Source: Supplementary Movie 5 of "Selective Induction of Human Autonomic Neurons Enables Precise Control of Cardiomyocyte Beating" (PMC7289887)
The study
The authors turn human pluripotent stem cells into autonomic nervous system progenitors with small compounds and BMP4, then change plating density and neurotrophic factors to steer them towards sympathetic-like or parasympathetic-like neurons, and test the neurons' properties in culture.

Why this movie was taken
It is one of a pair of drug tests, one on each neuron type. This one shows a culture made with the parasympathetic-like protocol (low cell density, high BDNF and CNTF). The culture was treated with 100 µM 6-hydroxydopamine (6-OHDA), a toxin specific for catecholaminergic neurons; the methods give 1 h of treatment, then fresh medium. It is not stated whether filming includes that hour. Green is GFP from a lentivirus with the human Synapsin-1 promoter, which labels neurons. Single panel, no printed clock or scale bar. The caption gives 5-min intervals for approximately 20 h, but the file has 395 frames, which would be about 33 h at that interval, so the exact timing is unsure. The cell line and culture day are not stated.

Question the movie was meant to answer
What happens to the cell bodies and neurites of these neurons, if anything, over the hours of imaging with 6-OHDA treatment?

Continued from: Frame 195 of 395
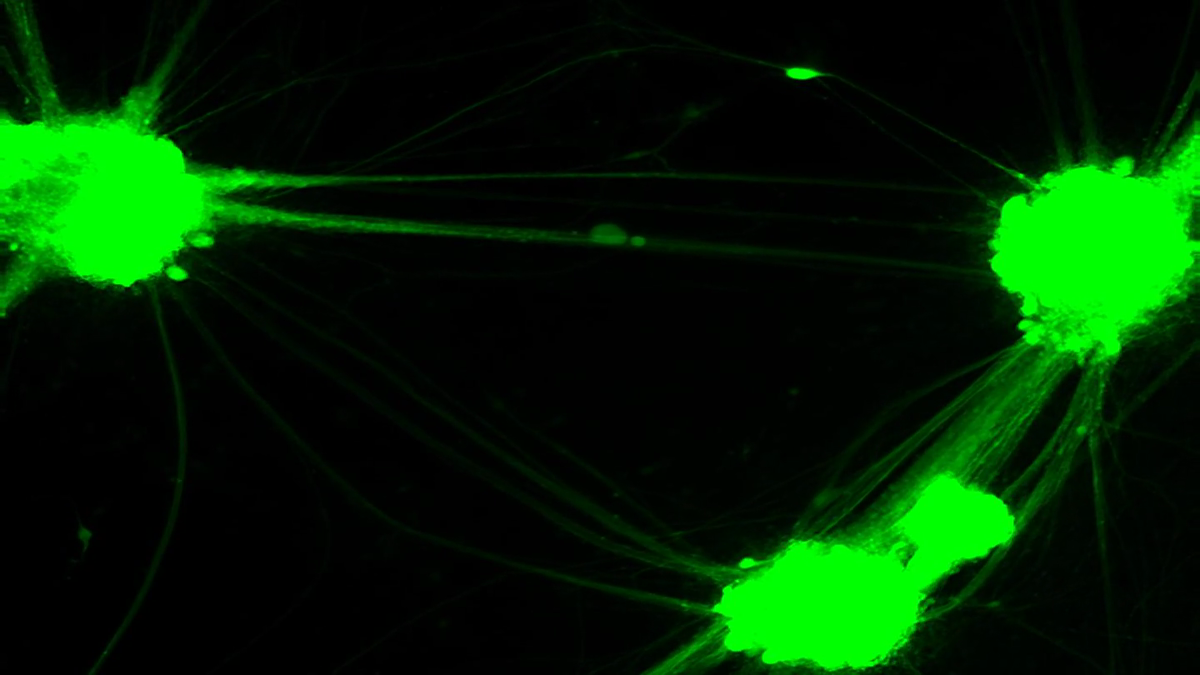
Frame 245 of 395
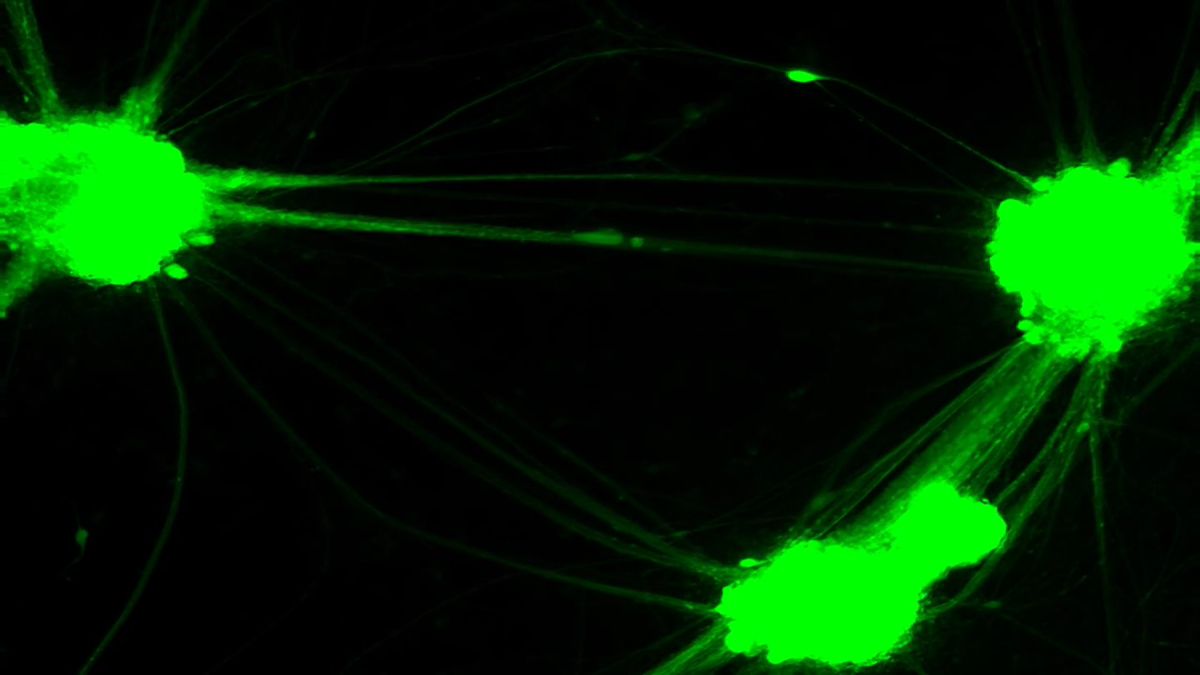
The small cluster is now merging with the lower cluster along a broad contact. Over about two and three-quarter hours the narrow cleft beside the neck fills gradually from within, leaving one continuous labelled mass with a waist. Somata and neurites probably pack into the crevice as adhesion pulls the margins together, while the small cluster moves in only slightly.

On the lower long fascicle, the larger body changes form. Its flatter, brighter part stretches along the bundle towards the distant cluster, while the dim round part sinks and has almost gone by the end; their small companion stays rounded. One cell spreading along the axons as its rounded part empties would explain both, but so would two overlapping cells of which one crawls off and the other flattens, slips beneath or dies. The stretched part grows brighter and the bundle stays unbroken, so a subsiding swelling or general GFP loss fits less well.

Puncta along the strands to the upper neighbour hardly change in number, and a tiny bleb-like profile appears at the small cluster's edge. These could be mild local stress, but the continuous neurites and the intact solitary neuron show no spreading 6-OHDA degeneration.

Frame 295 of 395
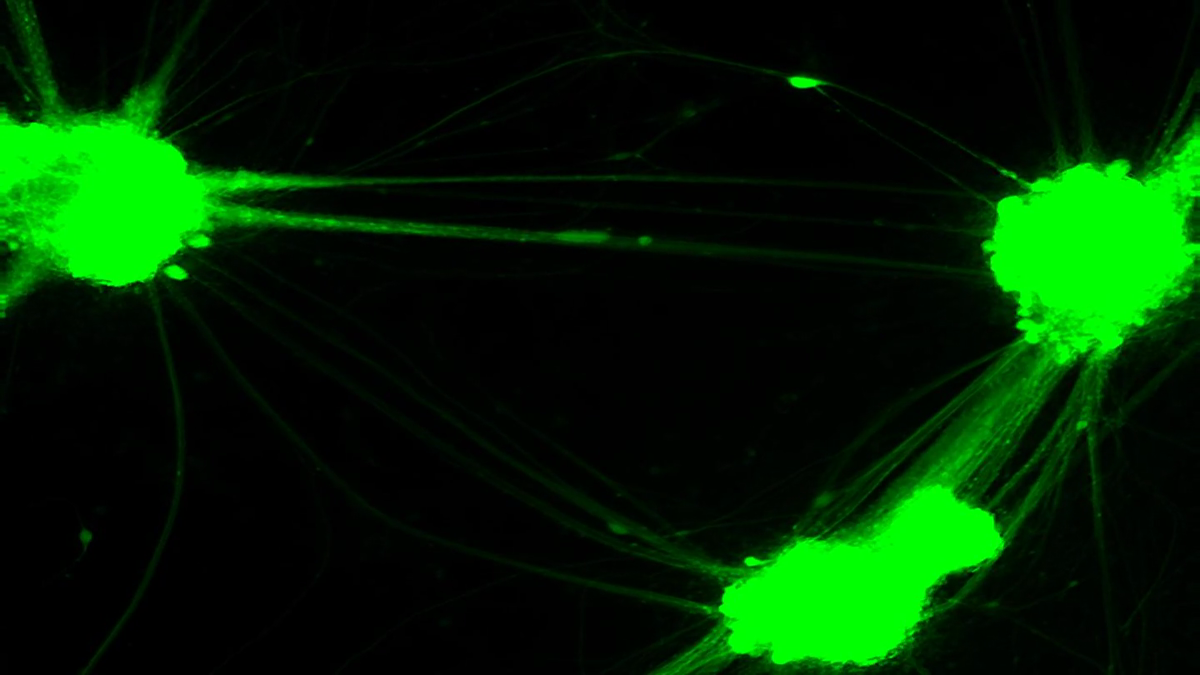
The merged aggregate is settling slowly: the former small cluster moves in only slightly over about two and three-quarter hours and its waist fills a little, so fusion now looks limited by crowding and by the neurites still tethering it to the upper cluster. Those strands stay attached and punctate without fragmenting. A second bleb-like profile joins the first on the same rim, then both fade by the end, as passing membrane blebs or shed fragments would; nothing around them breaks down.

On the lower long fascicle, the last of the dim round part disappears and the stretched body slides towards the distant cluster, while its small companion drifts the other way along an unbroken bundle. Its sustained travel and brightness favour a spread, migrating cell. On a curved fascicle near the lower cluster, another rounded body emerges and brightens without travelling, which fits a cell rising into focus or building up reporter better than one migrating in; a local swelling is possible.

The solitary neuron keeps its soma and processes, though one develops a distinct swelling just before it reaches the upper cluster. Cargo, a growing varicosity or mild beading could explain it; network-wide 6-OHDA degeneration is still not evident.

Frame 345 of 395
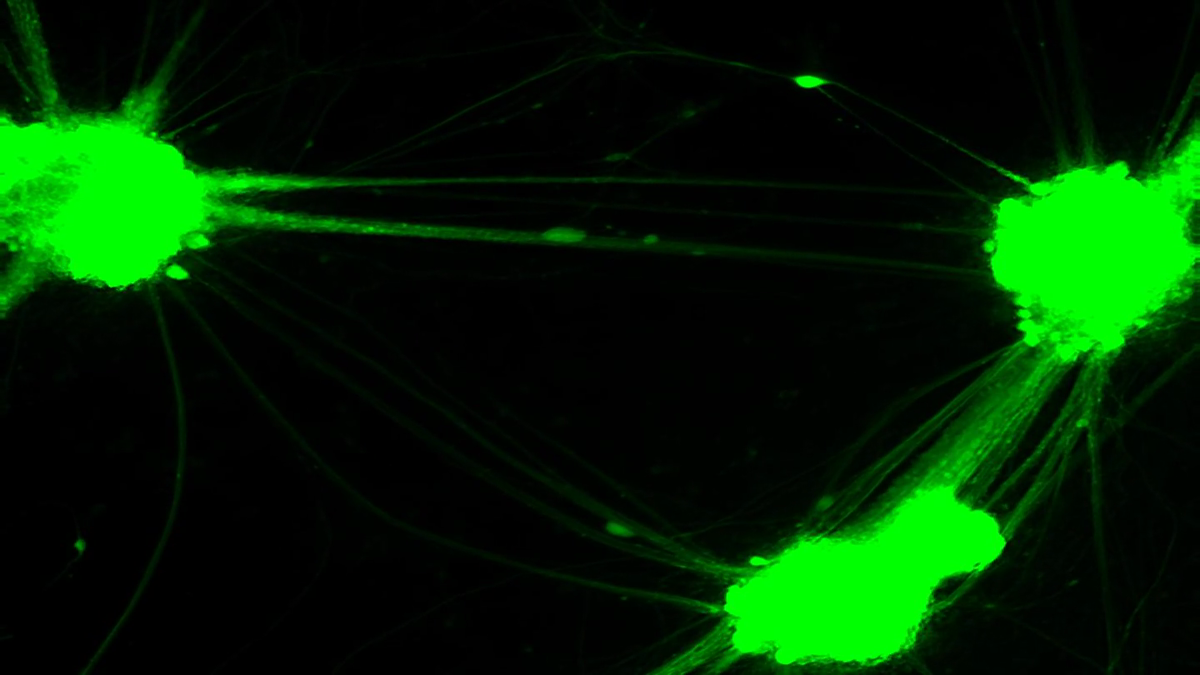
The merged aggregate stops advancing and shifts slightly back, its far margin and its former small-cluster rim moving together over nearly three hours. Pull from the strands to the upper cluster could now match or exceed whatever drew the small cluster in. The shoulder facing the upper cluster also changes gradually from a smooth dome to a drawn, ragged margin where those strands attach, as tether tension or somata edging onto the bundle could do, though the saturated rim is hard to read.

On the lower long fascicle, the stretched body shortens and thickens into an oval as it moves further towards the distant cluster, while its companion drifts slightly the other way. This change of shape during travel strengthens the migrating-cell reading. The rounded body on the curved fascicle near the lower cluster enlarges and brightens in place, so a cell gaining reporter or rising into focus, or a growing swelling, all remain open.

The solitary neuron's swelling near the upper cluster gives way to a longer, lumpy thickening, as redistributing cargo or membrane would, while the process stays continuous. The faint isolated cell beyond the distant cluster shifts, becomes more compact and brighter, and keeps fine processes, which fits movement or contraction better than loss of the membrane. Puncta on the stretched sheet are sharper, but its strands stay continuous, so widespread 6-OHDA degeneration is still not evident.

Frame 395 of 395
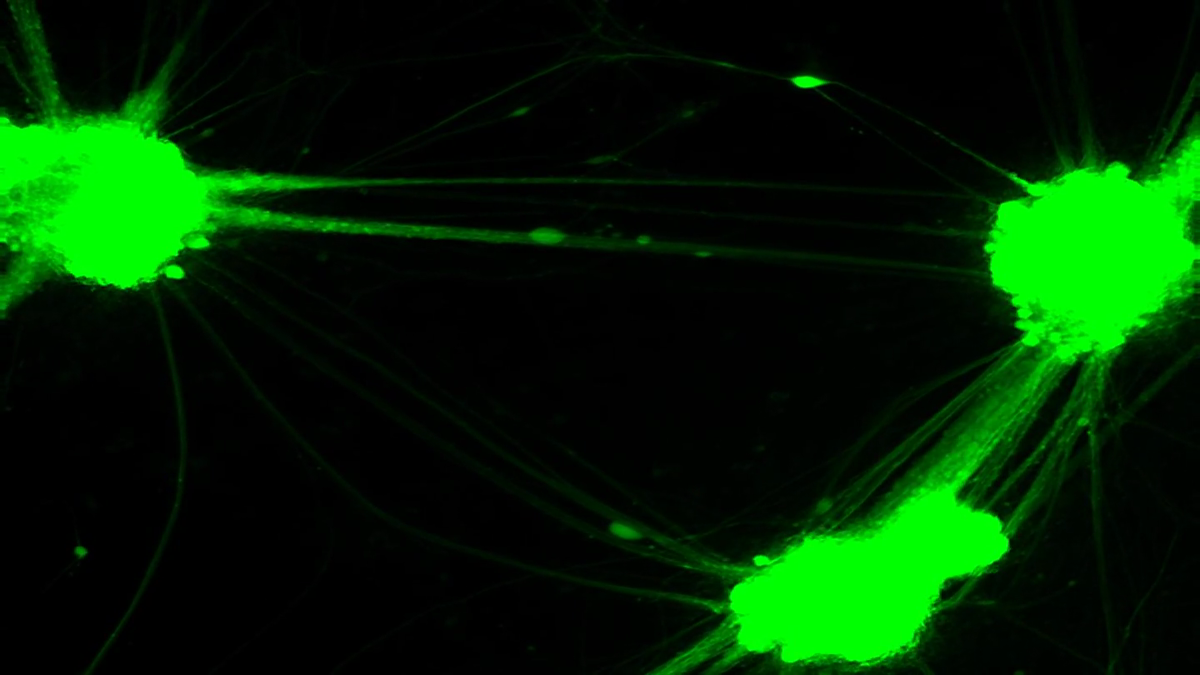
The merged aggregate ends the movie still adjusting its shape rather than breaking down. It shifts a little further back as one body, while the drawn shoulder sharpens and the notch beside the side lobe deepens gradually, probably as adhesion works against the strands tethering it to the upper cluster. Those strands remain punctate but unbroken.

The oval body on the lower long fascicle keeps travelling towards the distant cluster; its companion drifts slightly the same way but falls further behind. A few puncta lie beside the bundle where the dim round profile used to sit, perhaps debris from a lost cell. A spindle-shaped cell brightens among the upper thin neurites and moves away from the distant cluster, and the branched cell's soma continues towards that cluster. The rounded body near the lower cluster grows still larger in place. The isolated cell beyond the distant cluster rounds up and loses its tapered base, yet it keeps two fine processes and its strong signal, so contraction or migration is likelier than death.

Across the movie, about 22 hours, labelled neurons retain clusters, neurites and motility, so overt 6-OHDA degeneration is not evident. This fits low toxin uptake but cannot prove it: uptake was not measured, treatment timing is uncertain, and saturation could hide deaths inside clusters.

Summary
These pluripotent stem cell-derived neurons form a network of ganglion-like clusters connected by bundled neurites, in which adhesion and tension probably set the layout. Every third file frame repeats the one before, leaving 263 distinct pictures; at 5 min each the movie lasts about 22 h, which agrees with the caption. The gain in detail at frame 3 was a focus change, not growth.

The small cluster moves about its own diameter towards the lower large cluster, slowing as it goes, while neurites behind it lengthen without breaking (frames 3–95, to about 5 h). Its bridge thickens by frame 145 (8 h), and the two become one labelled mass with a waist by frame 245 (13.5 h). Fusion then stalls, perhaps limited by crowding and by neurites tethering it to the upper cluster, and after frame 295 (16 h) the aggregate shifts slightly back.

Meanwhile, a solitary neuron's soma creeps about its own length towards the upper cluster, a faint branched cell slides steadily towards the distant cluster, and bodies travel along the lower long fascicle.

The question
Labelled somata and neurites mostly survive. From frame 8 to frame 395 the long fascicles stay continuous, the saturated cluster area does not shrink, and the solitary neuron keeps its soma and thin processes. Signal unevenness along the upper long fascicle beside the distant cluster stays at about 7–11% while that stretch brightens. Puncta become more numerous in the stretched sheet and on a curved bundle without visible fragmentation. The exceptions are minor: bleb-like profiles that come and go (about frames 220–295), a dim round body on the lower fascicle that disappears by about frame 260 with puncta later nearby, and an isolated cell that rounds up but keeps two fine processes.

The companion movie of sympathetic-like neurons given the same drug looks very different: neurites bead visibly within about 2–3 h, unevenness along one fascicle rises from 8% to 30% as its signal halves, solitary somata round up, and the saturated soma area falls by about three-quarters over 21 h. The same measurements therefore detect degeneration where it occurs.

The movie answers the question partly. Overt, network-wide degeneration is not evident, but saturated signal could hide deaths inside clusters. Exposure timing is uncertain, the two cultures differ in cluster size and density, and there is no untreated control of these neurons. Resistance through low toxin uptake is compatible but unproven. In midbrain cultures, 60 µM 6-OHDA fragmented microtubules in most axons by 24 h, including those of non-dopaminergic neurons [PMC4016665], so actual exposure needs checking too.

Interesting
First, whole clusters fuse (frames 8–245). Neurite tension could tow a weakly anchored cluster, giving ganglion-like structures a way to coarsen; confined hippocampal cultures merge clusters similarly [PMC3222678]. The movement is clear; its driver is a guess. Cutting the leading or trailing neurites with a laser, or inhibiting myosin II with blebbistatin, should separate pulling from group migration. The late backward shift would be a good moment to cut the trailing strands.

Second, bodies move along fascicles, one stretching and then rounding into an oval as it travels towards the distant cluster (frames 228–395). Neurons or progenitors may use axons as tracks between clusters. I am fairly confident the travelling one is a cell rather than a swelling; another body, near the lower cluster, emerges and enlarges in place after frame 245 and could be either. Nuclear labelling with live tracking, then staining for neuronal, glial and progenitor markers, would test that and identify them.

Third, neurites between the upper and small clusters carry persistent puncta while lengthening. These could be varicosities, cargo or mild beading; my confidence in any one is low. Unsaturated imaging of treated and untreated cultures, with synaptic vesicle, mitochondrial and microtubule markers, would distinguish them. Comparing stretched with unstretched neurites would test whether tension matters.

